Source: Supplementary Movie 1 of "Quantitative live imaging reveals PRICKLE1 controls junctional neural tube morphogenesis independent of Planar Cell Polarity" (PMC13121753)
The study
The authors use live imaging, cell tracking and targeted manipulations in transgenic quail embryos to study how the neural tube forms in the junctional zone, the region between primary neurulation (rostral) and secondary neurulation (caudal).

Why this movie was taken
It is part of the basic tissue-scale description of the junctional zone, with no knockdown or drug. A Lifeact-EGFP embryo (cyan, reports F-actin) is cultured outside the egg. Single panel, anterior at the top. Labels: nt, neural tube; triangle, Hensen's node; dashed outline, JZ (junctional zone), which lies caudal and lateral to the node and rostral to the primitive streak; asterisk with S number, somite position (S5 in the first frame, S9 in the last). The methods describe tiled widefield epifluorescence with a 10x objective, about 30 min between frames. The printed clock runs from 0.0 to 6.0 h; scale bar 200 µm. The file repeats frames: about 13 of 34 are distinct.

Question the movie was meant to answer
Do the size, shape and position of the junctional zone change over these hours, and if so how?

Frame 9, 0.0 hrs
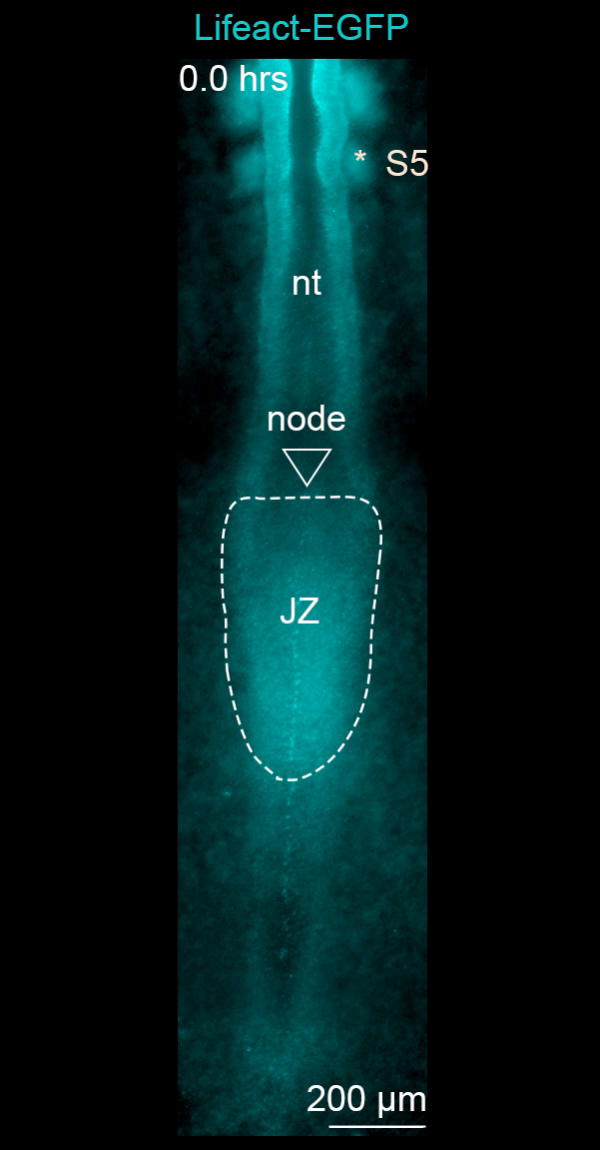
The quail embryo is building its trunk from head to tail, so one axis shows successive stages of neural tube formation. Rostrally, primary neurulation bends an epithelial plate into a tube; much later, in the tail, secondary neurulation condenses mesenchyme into a cord that hollows out. The junctional zone bridges the two. From other avian work, cells around and behind the node include neural and mesodermal progenitors: some stay in the epithelium, while others ingress through the streak, and the node regresses caudally as the axis elongates. This unperturbed embryo asks whether the zone holds its size and shape as that happens, or is remodelled or used up.

At the five-somite stage, the neural folds beside S5 are already narrow, F-actin-rich walls flanking a midline groove or lumen; widefield imaging cannot tell whether they have fused. Toward the node the neural plate is broader and its edges fainter, so folding is less advanced there. The junctional zone is a long, caudally tapering domain, roughly 330 by 590 µm, wider than the neural tissue ahead of it. Its Lifeact signal is strongest caudally, from denser actin or thicker tissue. A beaded F-actin line runs along its midline into the streak, probably marking constricted apices of ingressing cells.

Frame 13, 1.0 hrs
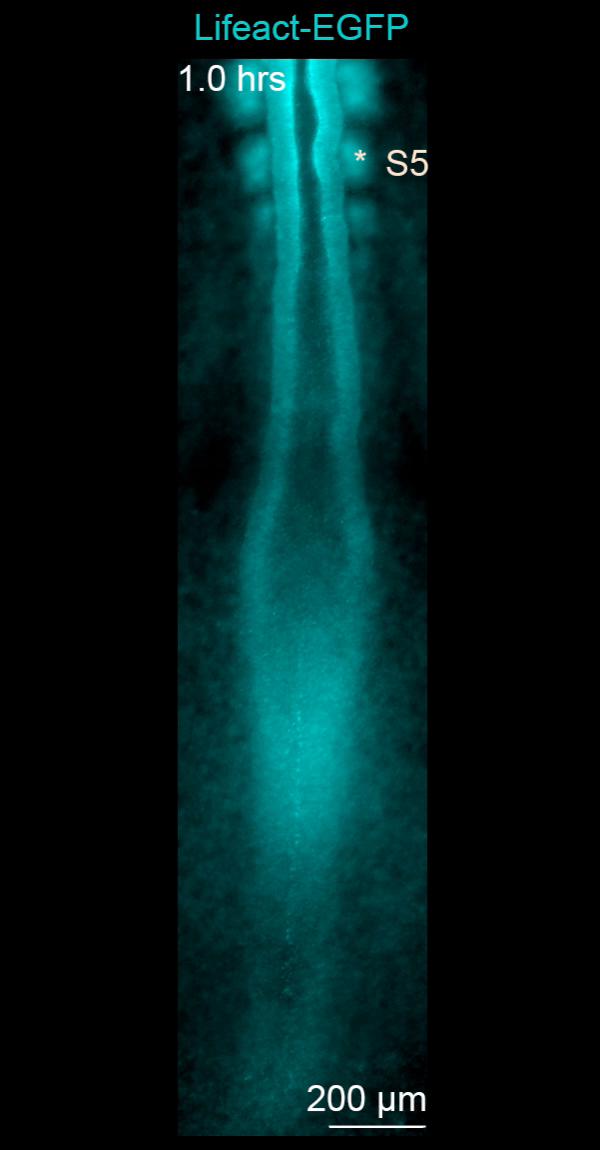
The axis is elongating caudally while its sides converge: relative to S5, the actin-rich core of the junctional zone and the rostral end of its beaded midline move about 100–150 µm tailward, and the core does so at a similar rate in each half hour. The widest span of the flanking tissue falls by about a tenth, from roughly 310 to 280 µm. The body of the core stays close to 200 µm wide and only its caudal end becomes more tapered, so narrowing is mainly in the lateral epithelium. Node regression probably carries the domain back, while convergence and ingression reshape it.

The zone's former rostral territory is now flanked by sharp, thick F-actin walls that taper into the neural tube, so its lateral epithelium is probably folding into neural wall as the node passes. The zone would then feed the tube from its front, although tracking is needed to show that the same cells are involved. Stronger wall signal may reflect apical actin, or simply epithelium turned edge-on.

Rostrally, the midline gap beside S5 falls by about 40% as the walls approach each other. A new somite pair appears just caudal to S5, showing that segmentation continues in culture.

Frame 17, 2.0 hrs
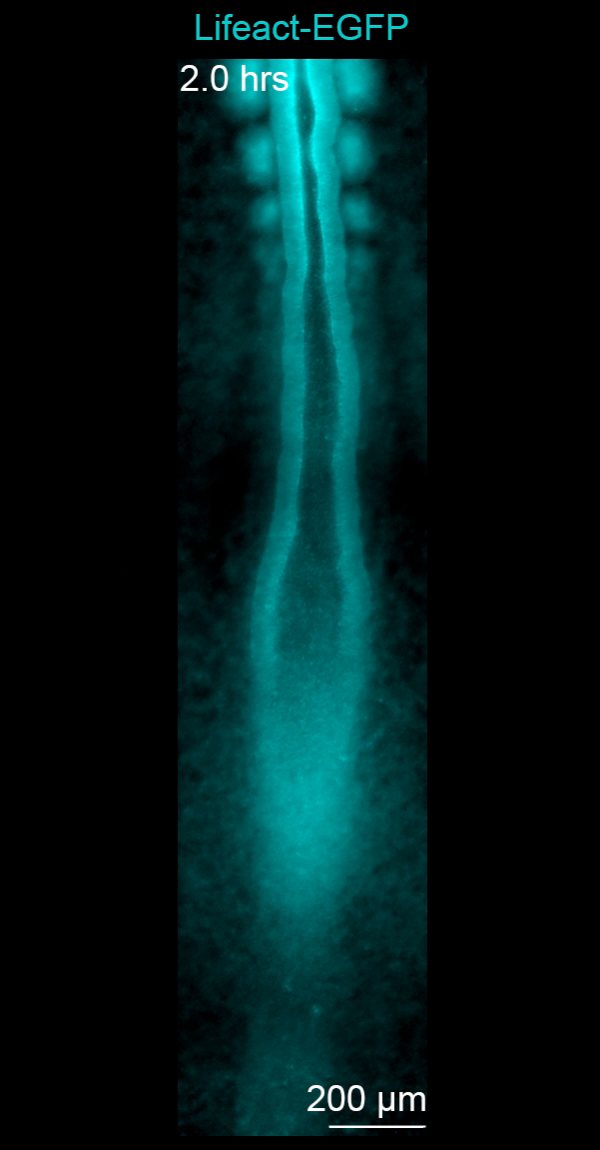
The junctional zone keeps travelling tailward as a coherent domain while neural folding follows behind it. Relative to S5, its actin-rich core moves back roughly another 110 µm, a pace similar to the previous hour, and the widest part of the flanking walls follows it. The span across those walls shrinks by about a tenth, whereas the core itself barely narrows, so convergence is clearest where the zone gives way to folding neural plate.

Just rostral to the zone, the walls sharpen and the gap at a fixed level falls by about 40% in steady steps. Medial convergence and hinging probably combine here with passage of the folding front. Near the somites, Lifeact is strongest along the walls' inner faces, which fits apical actomyosin, though epithelium seen edge-on would also look bright.

The beaded midline fades to a few puncta behind the core. Ingression may be slowing there, but a deeper or out-of-focus groove could hide it. S6 becomes better separated, with a faint pair forming behind it.

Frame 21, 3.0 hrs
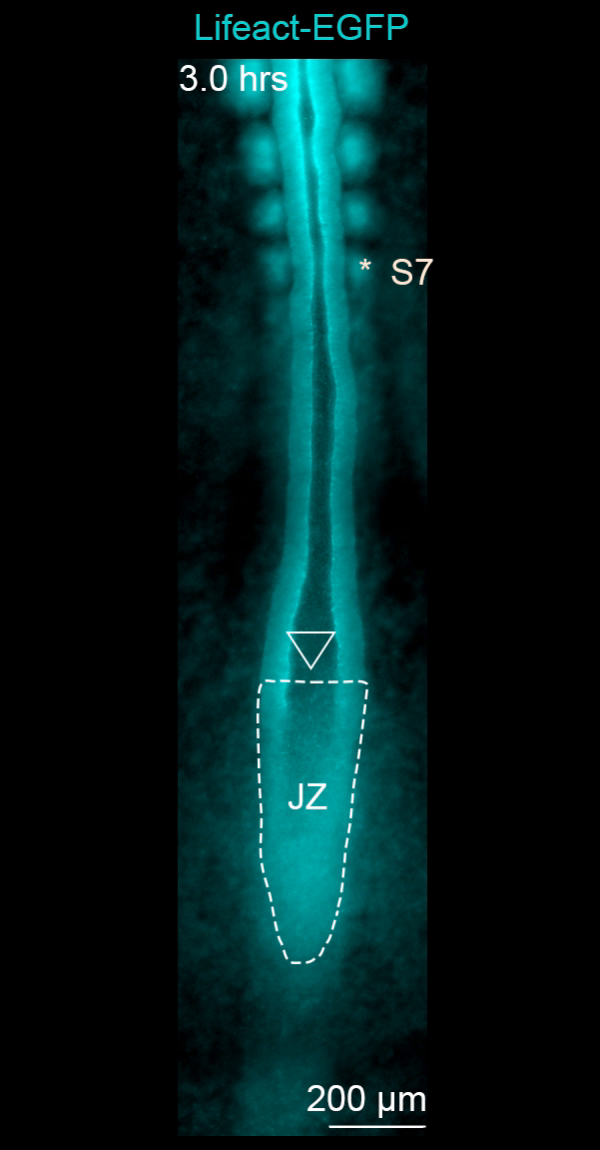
The junctional zone is narrowing without obviously shortening as it regresses. Its newly drawn outline measures about 225 by 580 µm, against 330 by 590 µm at the start, so its projected area has fallen by roughly a third while its core moved another 100 µm or so tailward. Convergence that simply traded width for length would have lengthened the zone. It is therefore probably also losing cells rostrally to the tube or downward by ingression, or hiding area by folding out of plane.

The F-actin walls now flank the node and continue into the rostral zone. This refines my earlier picture: folding begins within the zone rather than only behind it. Just rostral to the node, at a fixed level, the gap falls by nearly half and the outer span by about a quarter over both half hours. The walls thus move inward, rather than only thickening toward the midline, although passage of the folding front also contributes.

S7 is now a distinct pair, so segmentation keeps pace.

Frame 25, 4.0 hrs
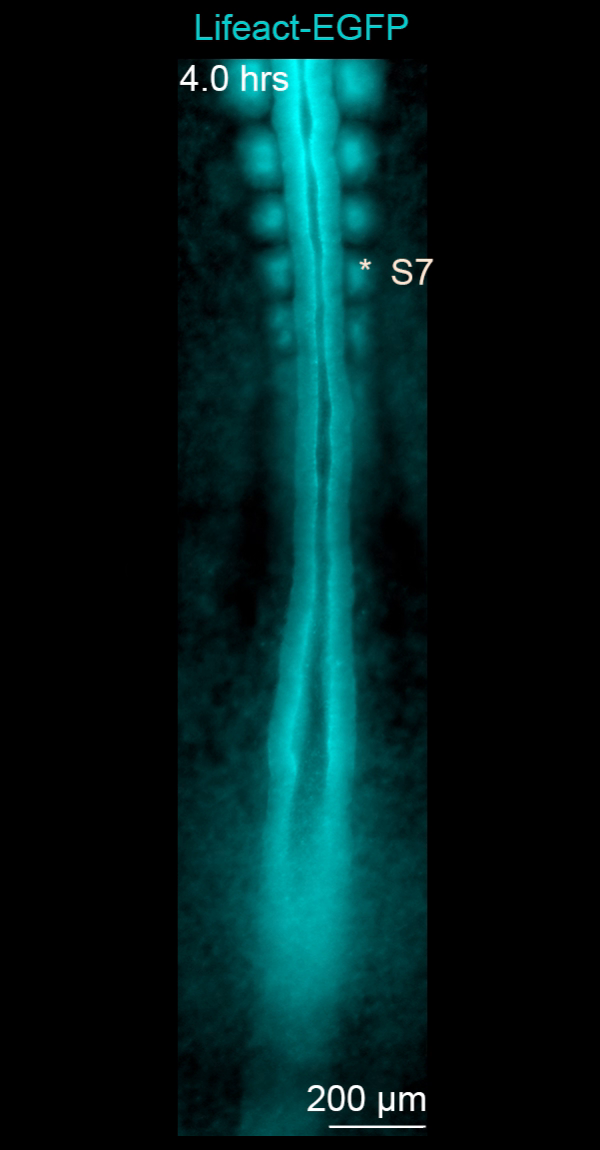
Folding is now advancing into the junctional zone itself. Its rostral part is turning into paired neural walls while its caudal, F-actin-rich core keeps regressing. At the level of the node mark at 3.0 h, the gap between the walls falls by more than half, from about 90 to 40 µm, most of it in the first half hour. The outer span drops by only about a quarter, so the walls are approaching each other, with the folding front also passing this level. The core moves roughly 100 µm tailward and stays about 180–190 µm wide, so narrowing is again strongest rostrally.

The walls now reach further tailward as faint ridges merging with the core, which fits rostral cells being handed to the tube, though only tracking could prove it. One wall has a local bend that the other lacks, suggesting that the two sides hinge slightly unevenly.

Rostral to this, the midline gap nearly halves but stays slightly open in places, so apposition may not proceed as a simple zipper. S8 is taking shape behind S7.

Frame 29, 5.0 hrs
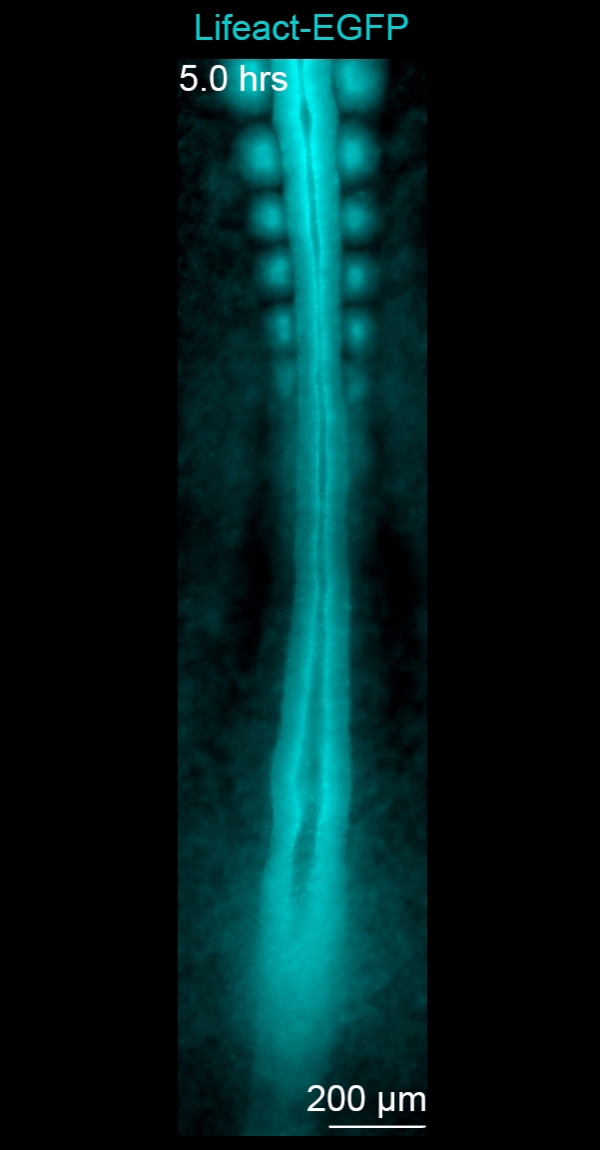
The junctional zone is still being converted into neural wall from its rostral end while its remaining core regresses. The F-actin-rich core moves another 100 µm or so tailward and remains close to 190 µm wide. The groove between the walls now cuts sharply into its front, so what was diffuse zone at 4.0 h is becoming paired folds.

The bend in one wall also moves about 100 µm tailward, keeping its distance from the core. It is therefore probably a kink in tissue carried back as the axis elongates, though a travelling fold would look similar. Facing it, the gap shrinks from about 65 to 40 µm, mostly in the first half hour, becoming narrower than the groove just rostral. This supports apposition starting at several levels rather than as one zipper.

Further rostral, the open stretch behind the somites closes to a fine slit. S8 is now distinct and S9 is emerging faintly.

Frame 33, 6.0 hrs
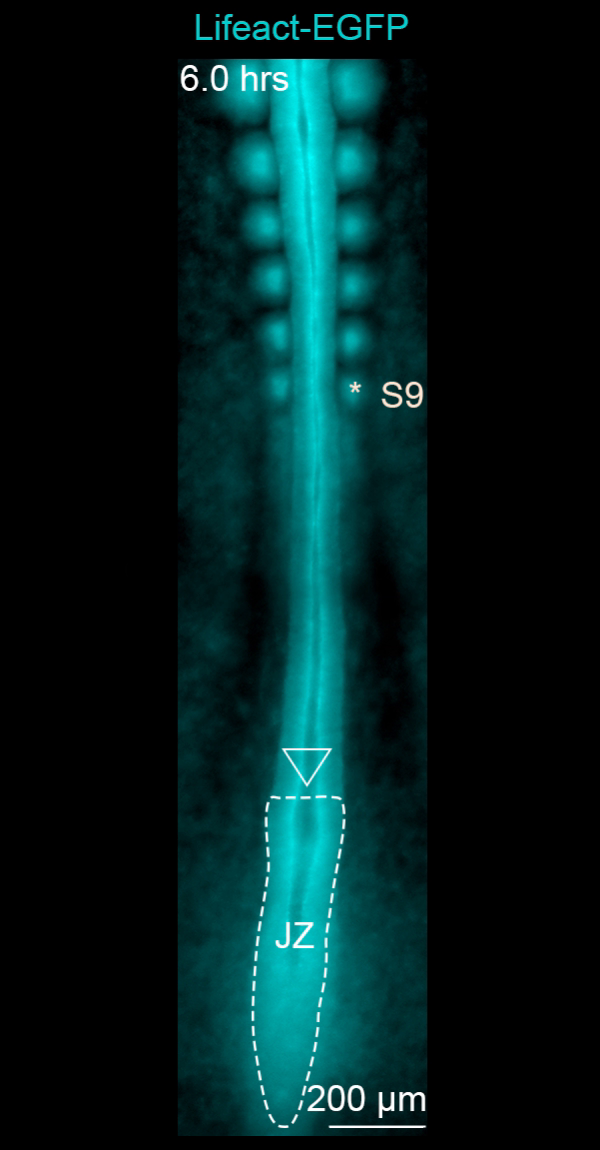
The junctional zone goes on narrowing and regressing without a clear net gain in length. Its outline is now about 165 µm wide, against 225 µm at 3.0 h and 330 µm at the start, so width has halved and projected area has fallen by over 40%, mostly before 3.0 h. The outline itself grows to about 690 µm from 580 µm, but its faint caudal tip is drawn about 50 µm beyond the half-intensity edge of the F-actin core, whereas at the start it stopped about 60 µm short of it. From the zone's front to that edge, the length is about 650, 580 and 630 µm at 0.0, 3.0 and 6.0 h. Convergence is thus not matched by lengthening of the zone; folding, ingression or loss to the tube probably takes up the tissue.

Paired F-actin walls now occupy the zone's rostral part, behind the node. Their pinch point moves about 75 µm tailward relative to the somites, and the groove behind it narrows by about a third, while an open pocket persists ahead. Closure remains discontinuous.

Beside S7–S9 the two inner F-actin lines merge into one, so apical surfaces are probably meeting, though fusion is unresolved. S9 is distinct: four pairs in six hours suggests healthy axial growth.

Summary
The quail embryo lengthens tailward while its epithelial neural plate narrows and folds into a tube. The junctional zone bridges this primary neurulation and later secondary neurulation, and other avian work places neural and mesodermal progenitors there (PMC8260230). At 0.0 h the zone is a broad domain behind the node, with a beaded F-actin midline that fades by 2.0 h. F-actin-rich walls sharpen just ahead of the zone by 1.0–2.0 h, flank its rostral part by 3.0 h, and bring paired folds into its front by 5.0–6.0 h. Behind them, an F-actin-rich core keeps regressing at about 100 µm per hour. Convergence probably narrows the zone, while folding and ingression probably remove projected area, but single cells are not resolved. The tube narrows to a fine midline beside the newest somites by 6.0 h, although fusion is unresolved. Four somite pairs form in six hours, about one per 90 min, the pace known for chick from the sixth somite (PMC11025740), so axial growth continues in culture.

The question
Yes: the junctional zone moves tailward, narrows and tapers, but does not clearly lengthen. Outlines at 0.0, 3.0 and 6.0 h give widths of about 330, 225 and 165 µm, and projected area falls by over 40%, mostly before 3.0 h. Outlined length is about 590, 580 and 690 µm, yet the last tip is drawn further beyond the F-actin core than the first; from the zone's front to the core's caudal edge it is about 650, 580 and 630 µm. Both ends therefore travel about 600 µm relative to the somites over six hours. Narrowing and displacement are clear, and the frames without outlines support them. The answer is partial for size: this is one embryo, with author-drawn borders and no depth, so volume and cell number remain unknown.

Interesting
First, the zone halves in width with little or no net lengthening, so this is not simple convergent extension. Tracked cells in another embryo of the study move mainly toward the midline with little drift along the axis, which fits. The missing area could go into folding, ingression or the tube. Confidence is fairly high for narrowing, moderate for constant length because the caudal border is faint; tracking labelled cells across both borders and in depth would settle where the tissue goes.

Second, the walls approach each other at separated levels, leaving an open pocket between narrower stretches at 5.0–6.0 h. Chick spinal folds are known to meet at several button-like points, although the posterior neuropore is described as zippering (PMC13680966), so discontinuous closure this far caudally would be notable. I am fairly confident about the uneven gap but not about fusion; confocal cross-sections, or local laser ablation at a pinch point, would test it.

Third, the beaded midline F-actin fades by 2.0 h, before paired folds enter the core. Ingression might decline as the epithelium switches to folding, but a control embryo of the study shows a beaded midline appearing and fading again while its walls are already folding, so focus or intermittent constriction is at least as likely. Confidence is low; deep imaging with apical and basement-membrane markers, plus counts of ingressing cells, would tell.

